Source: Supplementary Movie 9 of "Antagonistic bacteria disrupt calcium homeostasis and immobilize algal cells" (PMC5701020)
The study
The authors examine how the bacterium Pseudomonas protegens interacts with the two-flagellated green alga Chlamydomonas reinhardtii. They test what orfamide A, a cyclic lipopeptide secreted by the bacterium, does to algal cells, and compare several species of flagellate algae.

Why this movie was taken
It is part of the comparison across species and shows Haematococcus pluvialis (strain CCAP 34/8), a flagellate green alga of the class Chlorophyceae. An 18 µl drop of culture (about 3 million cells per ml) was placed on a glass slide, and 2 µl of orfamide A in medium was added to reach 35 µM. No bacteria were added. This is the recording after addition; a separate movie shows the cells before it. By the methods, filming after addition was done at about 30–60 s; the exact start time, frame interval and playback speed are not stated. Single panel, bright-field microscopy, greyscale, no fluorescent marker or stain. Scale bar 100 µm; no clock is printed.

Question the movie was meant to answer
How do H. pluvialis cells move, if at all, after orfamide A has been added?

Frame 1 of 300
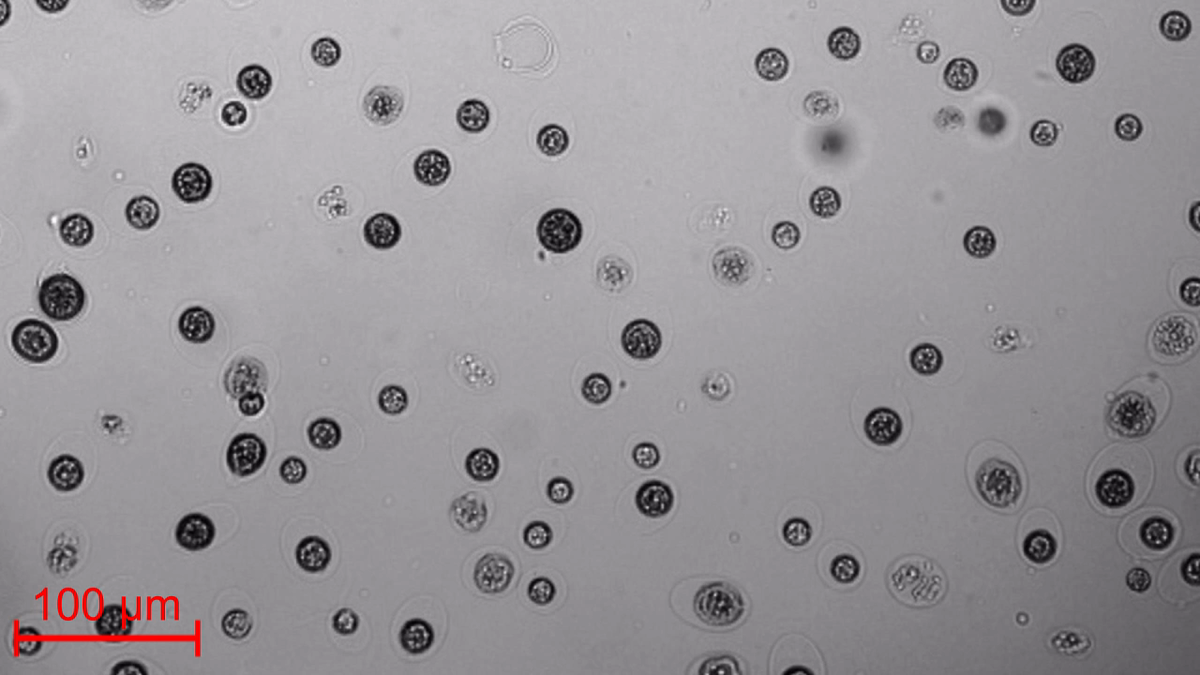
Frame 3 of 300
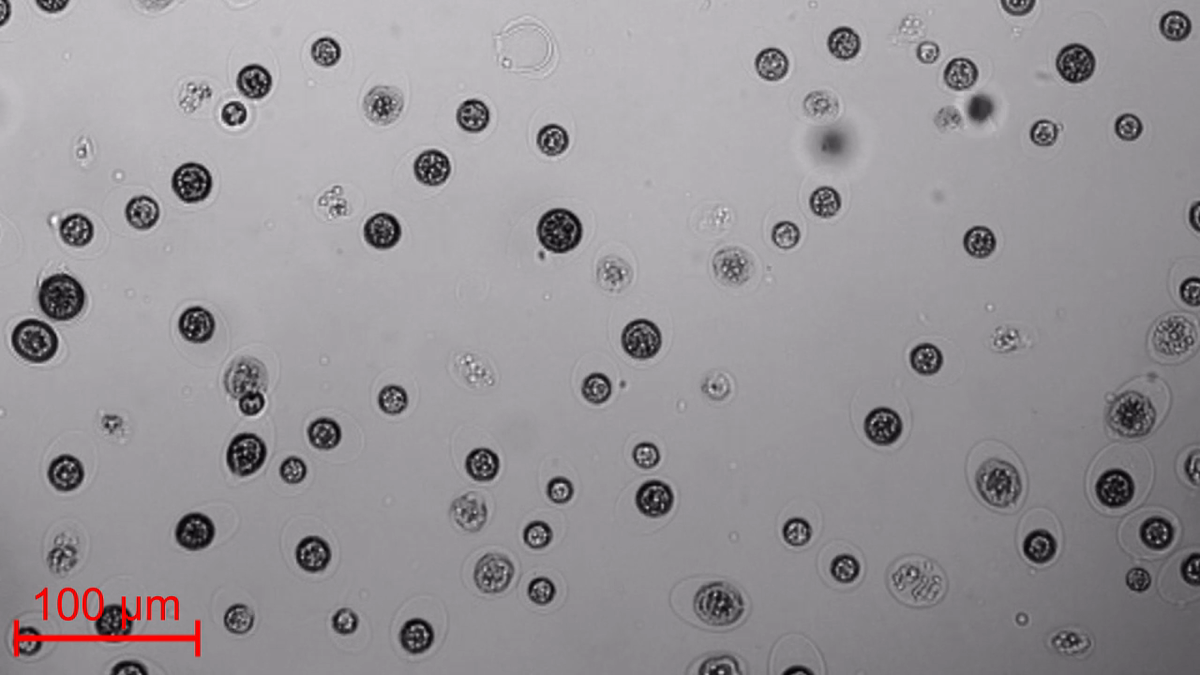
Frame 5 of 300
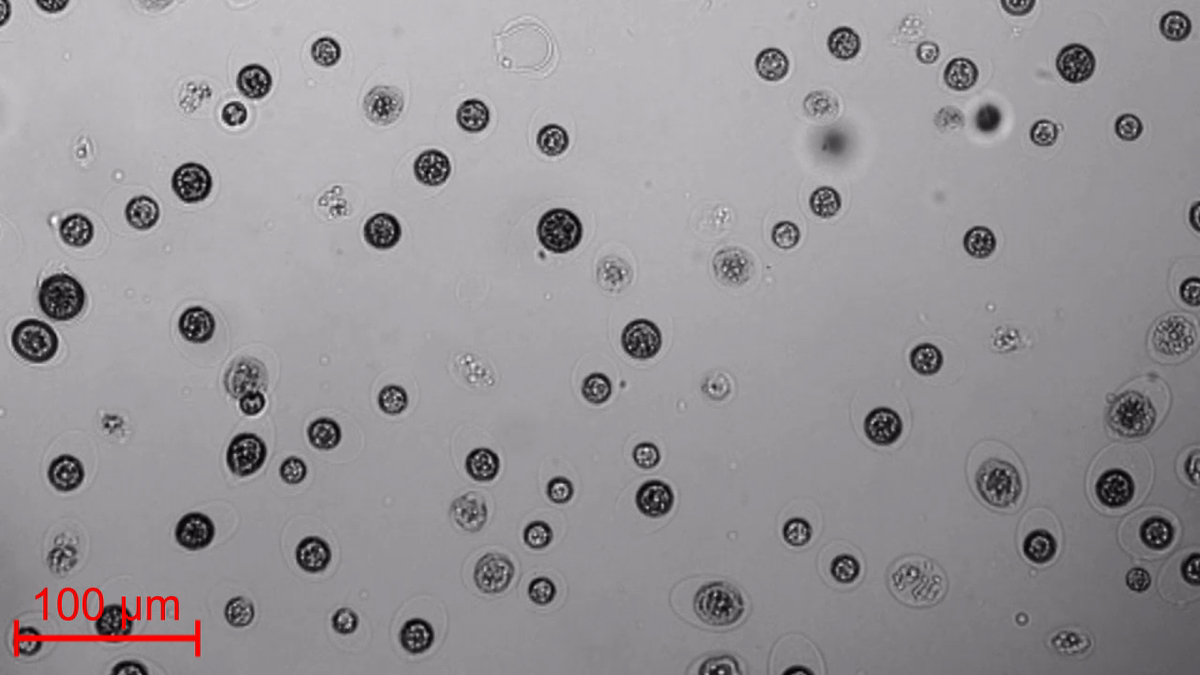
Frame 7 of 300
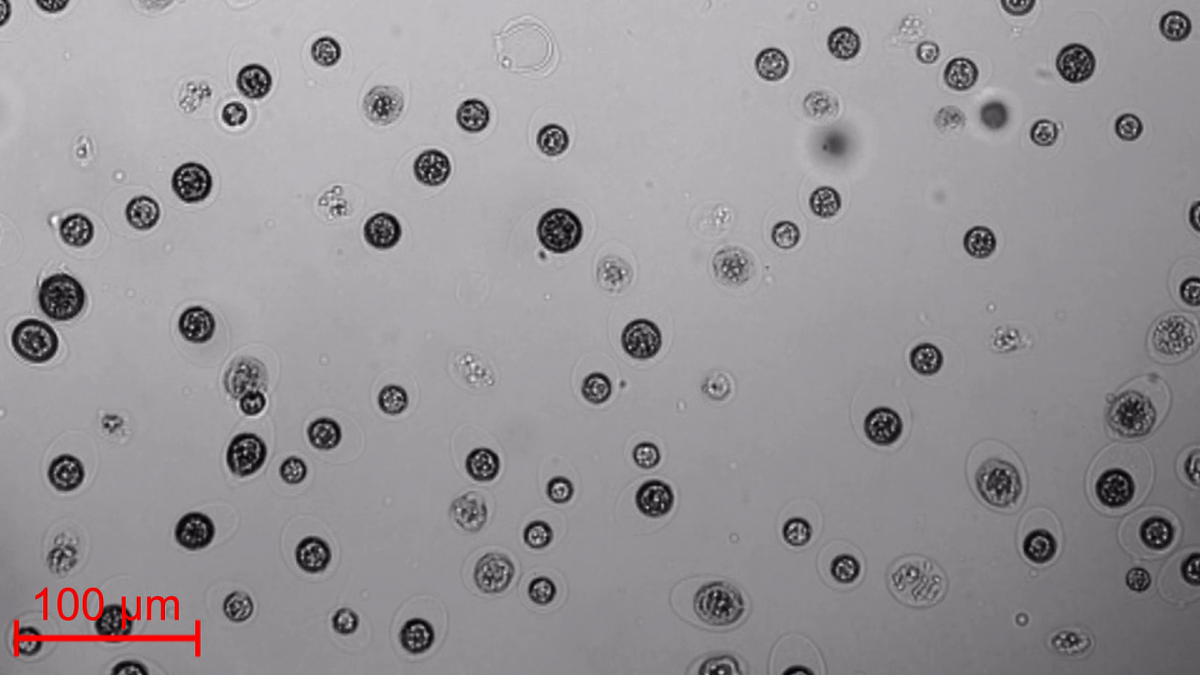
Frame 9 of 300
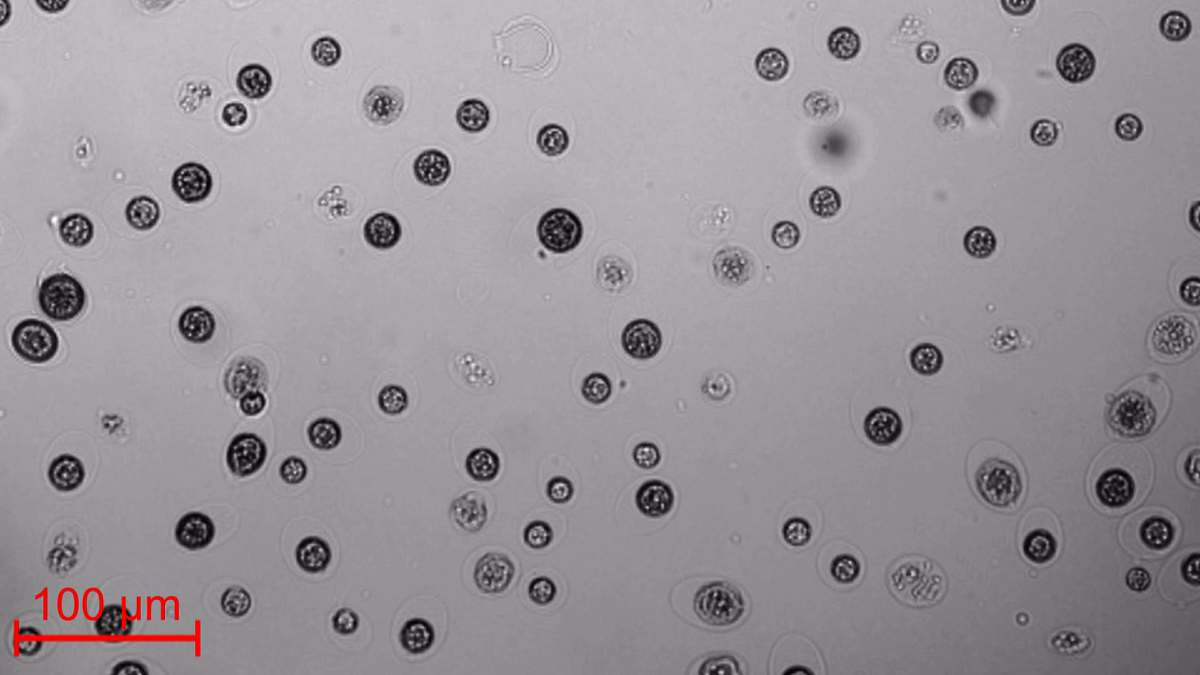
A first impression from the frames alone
A spinning cell reverses direction and turns four to five times faster at about frame 41, then holds that pace to the end. The cell first makes one slow turn of about 36 frames. It then turns the other way in loops of eight to nine frames, about 12-16 µm across, and its envelope turns with it. A cell losing power should slow down. A sudden change of sign and speed suggests a switch between two states of flagellar drive, such as one flagellum stopping, being shed or changing waveform, while the other keeps working. Known from Chlamydomonas: cells with one flagellum orbit in this way. Inference: the flagella of one cell may respond to orfamide A at different times, so this may be a stepwise loss caught midway. Release from a partial tether is an alternative.

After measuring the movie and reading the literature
A treated alga abruptly reverses and speeds its spin
After a bacterial toxin was added, one algal cell stopped its slow turn, reversed, and then spun almost five times faster for the rest of the recording; what its flagella did to cause this cannot be told from the movie.

What cannot be shown comes first. The explanation needs both flagella followed through the switch, and the movie does not allow it. It is also one event: 1 cell in 1 movie, with no repeat in three other scorable movies.

The event itself is solid. For 37 frames the cell's body and envelope turn together counterclockwise at about 9 degrees per frame. It stalls, reverses between frames 41 and 42, and within about five frames runs clockwise at 44 degrees per frame, a pace it keeps to frame 300. The orbit is about 14-16 µm across after the switch and slightly larger before.

Sampling could fake a reversal. Every third frame interval is short: 88 of 89 moving untreated tracks show it at the same frame phase, and a Movie 9 swimmer shares the pattern with our cell (correlation 0.75). The cell's scatter scales with its apparent speed in both phases, which a hidden full turn per frame would not allow. Nor did the cell roll over: its texture matches directly, not as a mirror image, through the first 80 degrees of new rotation.

So the driving torque seems to have changed sign. A change in drag could not do that alone, although the envelope's position shifted by about 14 degrees relative to the orbit, so contact with the surface may have contributed. During the slow ramp at frame 43 a curved filament, probably a flagellum, is visible at the cell's edge, with a fainter curl on the same side at frame 38. Only one is ever seen. That fits a cell losing its second flagellum, but equally a cell with one flagellum all along that changed its beat. I put stepwise loss at 40%, a one-flagellum switch at 22%, changed dominance at 18% and a surface effect at 15%.

Orfamide is not shown to be the cause. Untreated H. pluvialis also turn both ways: 2 of 23 tracks pass the strict two-sign test, although both are drifting swimmers without the slow-to-fast switch.

The paper reports motility loss for this species as a population outcome. Figs 2, 4 and 6 concern C. reinhardtii, and the supplement has no Haematococcus match. The nearest known result is in-place orbiting of Chlamydomonas after mechanical loss of one flagellum (PMC9695637), with uni1 rotation close behind (PMC12053360). What remains new is the switch caught within one cell. It is a prompt for high-speed phase contrast in the first minute, not a finding about how orfamide acts.

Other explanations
(b) One flagellum throughout, changing waveform or beat plane: about 22%. For: only one filament seen, same side at frames 38 and 43; uni1 models with altered waveform turn slower and more often the other way. Against: no within-cell switch found in that paper.
(a) Both flagella kept, dominance or waveform changed, perhaps by Ca2+: about 18%. For: orfamide A raises Ca2+ in C. reinhardtii (Fig. 4c, d). Against: Ca2+ and flagella unmeasured here.
(c) Partial tether, surface contact or release: about 15%. For: explains the slow, non-translating start; the envelope's offset from the radial axis moved from about 0 to -14 deg between phases, so attachment geometry may have changed. Against: drag alone cannot reverse sign.
(d) Other or unknown: about 5%.
Whether any of these is due to orfamide is a separate question and untested: untreated cells turn both ways (57 of 93 by a loose noisy test; 2 of 23 by a strict one).
Rejected: alias, flip for the first 80 deg, drift, cuts and brightness. No collision seen in frames 31-58.

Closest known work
Nearest: PMC9695637 (opened by passages). Wild-type C. reinhardtii that lost one flagellum by shear orbit and spin in place. Same: in-place orbit. Left as new: a switch of sign and speed caught within one cell, in H. pluvialis.
PMC12053360 (opened): uni1 cells rotate in place at 4.3 Hz, 44 of 46 counterclockwise; demembranated models slower, 10 of 56 clockwise. Same: steady one-flagellum rotation whose direction may depend on waveform. Differs: no switch event.
PMC5701020 (source, opened): population-level motility loss only.
PMC11009677 (passages): orfamide A acts within about 1 min via Ca2+; no single-cell rotation found.
PMC7358129 (keyword search only, no match).

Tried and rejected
My first draft said no flagellum was resolved and nothing relevant was seen near the cell; background-subtracted frames corrected this. Co-rotating averages showed no flagella. The upper-right blurred cell seemed to change loop sign, but its early path is nearly edge-on with equal positive and negative frequency, so it is not counted; a dark rod beside it is unidentified. Envelope chirality was inconclusive for a flip, and its first segment fitted badly. Bright patches beside the cell in checks are the scale bar's end or background subtraction, not structures. The Movie 8 tracker swaps cells where they cross, which limits the control. Movie 5 not analysable. A check returned no output.

